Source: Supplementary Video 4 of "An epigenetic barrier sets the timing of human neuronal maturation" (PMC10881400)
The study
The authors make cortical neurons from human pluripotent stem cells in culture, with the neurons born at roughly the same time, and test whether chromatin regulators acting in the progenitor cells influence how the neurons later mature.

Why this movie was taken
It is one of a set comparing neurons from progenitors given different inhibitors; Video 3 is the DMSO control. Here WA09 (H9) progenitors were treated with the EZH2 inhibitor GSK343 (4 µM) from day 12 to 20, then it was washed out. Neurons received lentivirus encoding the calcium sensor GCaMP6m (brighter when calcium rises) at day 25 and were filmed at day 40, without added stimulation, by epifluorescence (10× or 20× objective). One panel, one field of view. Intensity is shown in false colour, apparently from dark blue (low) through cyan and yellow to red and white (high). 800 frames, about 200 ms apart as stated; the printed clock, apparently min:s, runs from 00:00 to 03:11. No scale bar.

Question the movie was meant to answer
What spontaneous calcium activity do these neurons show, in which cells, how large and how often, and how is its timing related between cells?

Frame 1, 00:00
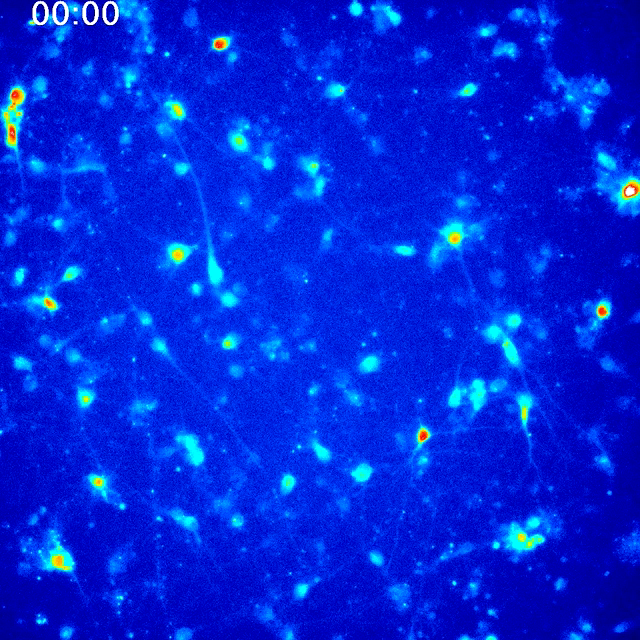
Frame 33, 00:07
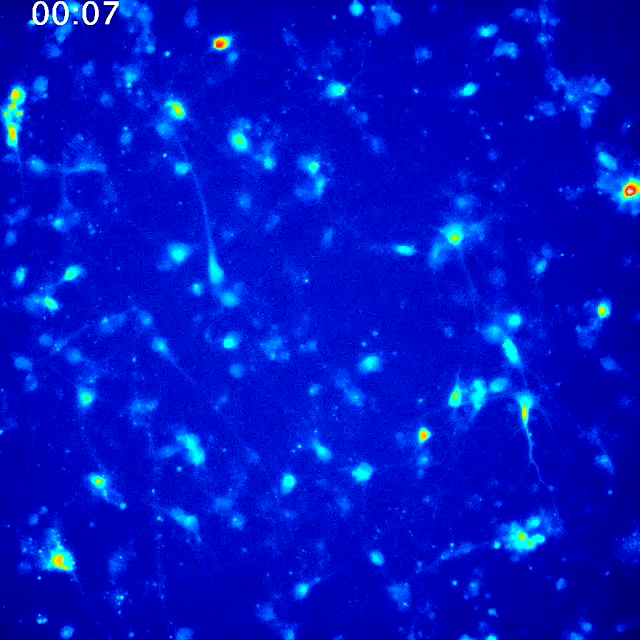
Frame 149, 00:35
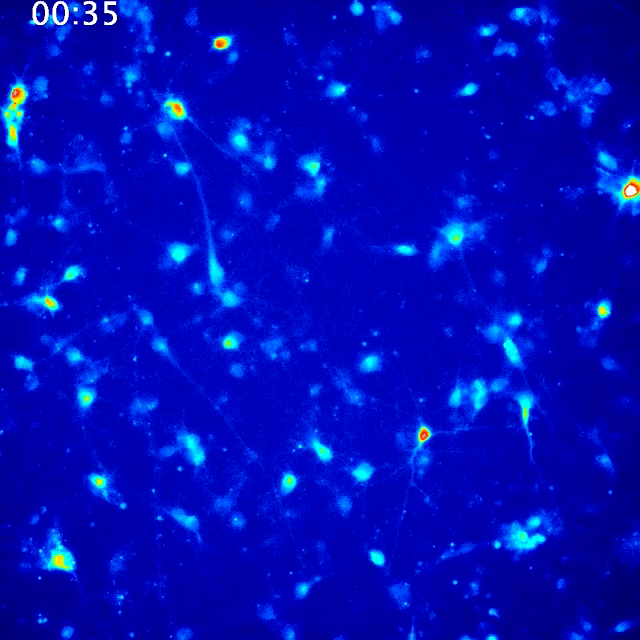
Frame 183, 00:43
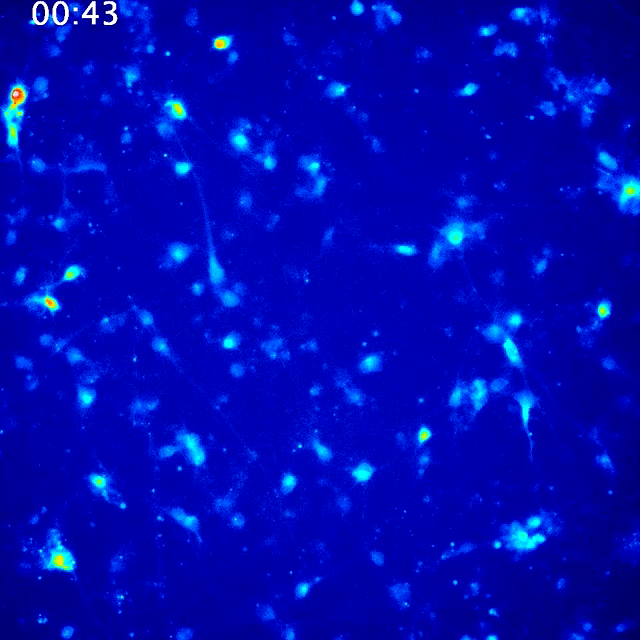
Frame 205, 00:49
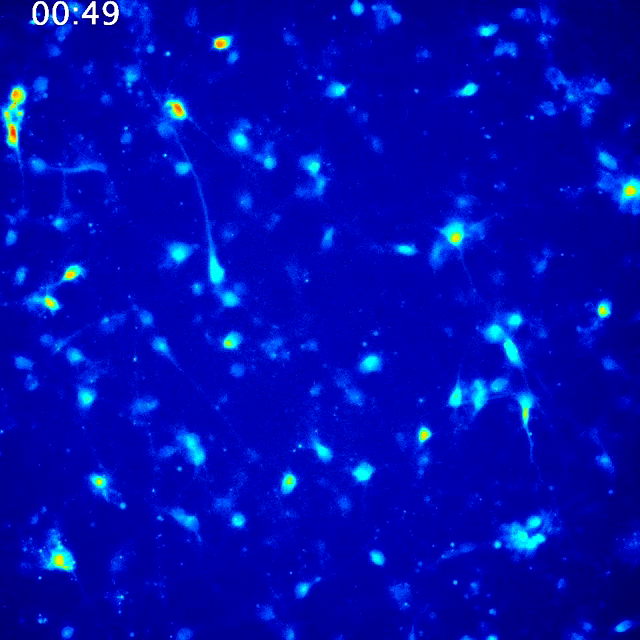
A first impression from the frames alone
One compact neuron often fills its neurites with calcium just before the network bursts. In the sampled frames this neuron's soma is high and its neurites are filled at frame 1 (burst 00:02), frame 115 (burst 00:28), frame 149 (00:36), frame 297 (01:12), frames 434-437 (01:47), frames 502-503 (02:01), frame 559 (02:15), frame 593 (partial burst 02:24) and frame 723 (02:55). The multipolar core is quiet at most of these moments. The notes treated single cases as coincidence, but together they make this cell a candidate early recruit or hub. There are counter-examples: it is dim at frame 525, just before the 02:08 burst, and it fires at 03:11, just after the 03:08 burst. Hub-like cells that can trigger network events are known in other developing circuits. That this cell plays such a role is a guess, because it fires often and the sampled frames are few.

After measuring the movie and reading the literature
Busy neuron often fires before network bursts
One very active neuron fired in the three seconds before 21 of 22 network bursts, but it fires just as readily that long after the previous burst when no new burst is near, so the movie does not show that it triggers bursts.

Whether this neuron causes anything was not tested; no cell was stimulated or removed. The test the hub claim needs most, a lead beyond what time since the last burst predicts, came out against it.

The cell is real. Pixels that rise and fall with it between bursts trace one soma and about six thin neurites, so the filling is its own. The timing is also real: it has an onset 0.5-2.9 s before 21 of 22 bursts, against 14.4 by circular shift (p = 0.0026), and shuffling its intervals gives p = 0.0002. Most cited frames hold; frame 1 and frame 559 are weak, and the supposed counter-example at 525 is a lead.

The hub reading does not follow. The cell fires 53 times, so a random window of that length holds an onset 65% of the time. It is almost silent for 3 s after each burst (4 of 22 against 14.5). That silence is not missed detection, because added events of ordinary size are found there 86 of 95 times. At matched times since the last burst, in intervals whose next burst is still at least 2.9 s away, it is just as active: 16 of 17 observed, 16.3 expected. A looser version of this control, using any longer interval, left an excess at one threshold (18 of 19 against 14.2, p = 0.03) and none at three others. The clean version has few comparison intervals, so a small effect could be missed.

Nor is it alone. Between 10 and 48 other cells fire in each pre-burst window, and six others lead at least 18 of 22 bursts. In a hazard regression it ranks 14th of 80. At its 19 events away from burst onsets, other cells fire with it (4.9 against 2.6 onsets, p = 0.003) and in the second before it (p = 0.016), but not after it (p = 0.30). That is what a participant does, not a trigger. It favours some shared activity, which I cannot separate from weak early recruitment.

Of five other movies, two could be tested and neither held a significant leader: EHMT1/2 inhibitor, best cell 10 of 14 (p = 0.06), and day 70, where bursts arise from near silence.

The paper reports amplitude, frequency and synchronous rate only; I found no cell order in the passages read or in Figs 1 and 4, Extended Data Figs 2, 4, 5 and 6, or Supplementary Fig. 7. Burst leaders are known from rat cultures (PMC3704672), and so is nucleation without special cells (PMC3704913).

Full-rate data, longer recordings and single-cell stimulation would decide.

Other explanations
1. Early recruit that follows a shared build-up (about 14%). For: its derivative is raised about 1.4 s before bursts in soma and neurites; leading events are larger than solitary ones (31.7 against 21.7 display units); at its 19 events away from burst onsets, other cells have 4.9 onsets in the same half second against 2.6 by shift, p = 0.003, and also more in the second before (3.4 against 2.6 per bin, p = 0.016). Against: no excess in the cleanest time-matched test; the population ramp itself is not beyond time since last burst (p = 0.18-0.27). These 19 events include some 1-3 s before bursts.
2. True hub or trigger (about 4%). For: 21/22. Against: after those 19 events others do not rise (3.2 against 3.1 per bin, p = 0.30), whereas they rise with and before it; 16 of 53 onsets have no burst in or soon after; leads scatter from 0.5 to 2.9 s; burst 189 has none.
3. Artefact (about 2%): glow, colour inversion, bleaching. Against: neurites outline one cell above local background, both halves agree.

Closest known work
Nearest: PMC3704672 (opened), rat cortical cultures on electrode arrays, where 'major burst leaders' consistently fire first and stimulating them gives earlier responses. Same: privileged early cells before bursts. Differs: here a slow calcium lead of 0.5-2.9 s in one human neuron, no perturbation, and no excess in the cleanest control. What is left as new is only the description of this one cell.
PMC3704913 (opened): bursts in rat cultures nucleate locally by noise amplification, with no need for special cells.
PMC13129645 (opened by keyword): model of human iPSC networks in which highly connected cells fire tonically like pacemakers and coordinate burst initiation; no imaged cell.
PMC5845705 (opened by keyword): hPSC networks, GABA and gap junctions; passages read describe no burst leaders.
PMC7486410 (abstract only): early-born GABA hub neurons in hippocampus.
PMC6674346 and PMC3964285 could not be opened.

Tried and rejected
Lead beyond time since last burst: none with clean comparison intervals (16/17 against 16.3); the cell ranks 28th of 34 frequent cells there. 13 of those 34 reached p < 0.05 in that test; I did not follow these up, since cells with very few pre-burst events gave small p values in the earlier version. Hazard regression: rank 14 of 80. Window without the last half second: p = 0.07 soma, 0.21 neurites. Population ramp beyond recovery: p = 0.18-0.27. Recruitment of others after the cell's events: p = 0.30. I first called its isolated events near-baseline for other cells; a shift test shows same-bin co-activity (p = 0.003), so that was corrected. Masked detection as the cause of post-burst silence: rejected by injected events. Other movies: 0 of 2 testable. Positive control: the event finder shows a population peak of 29 onsets per bin at burst onset.

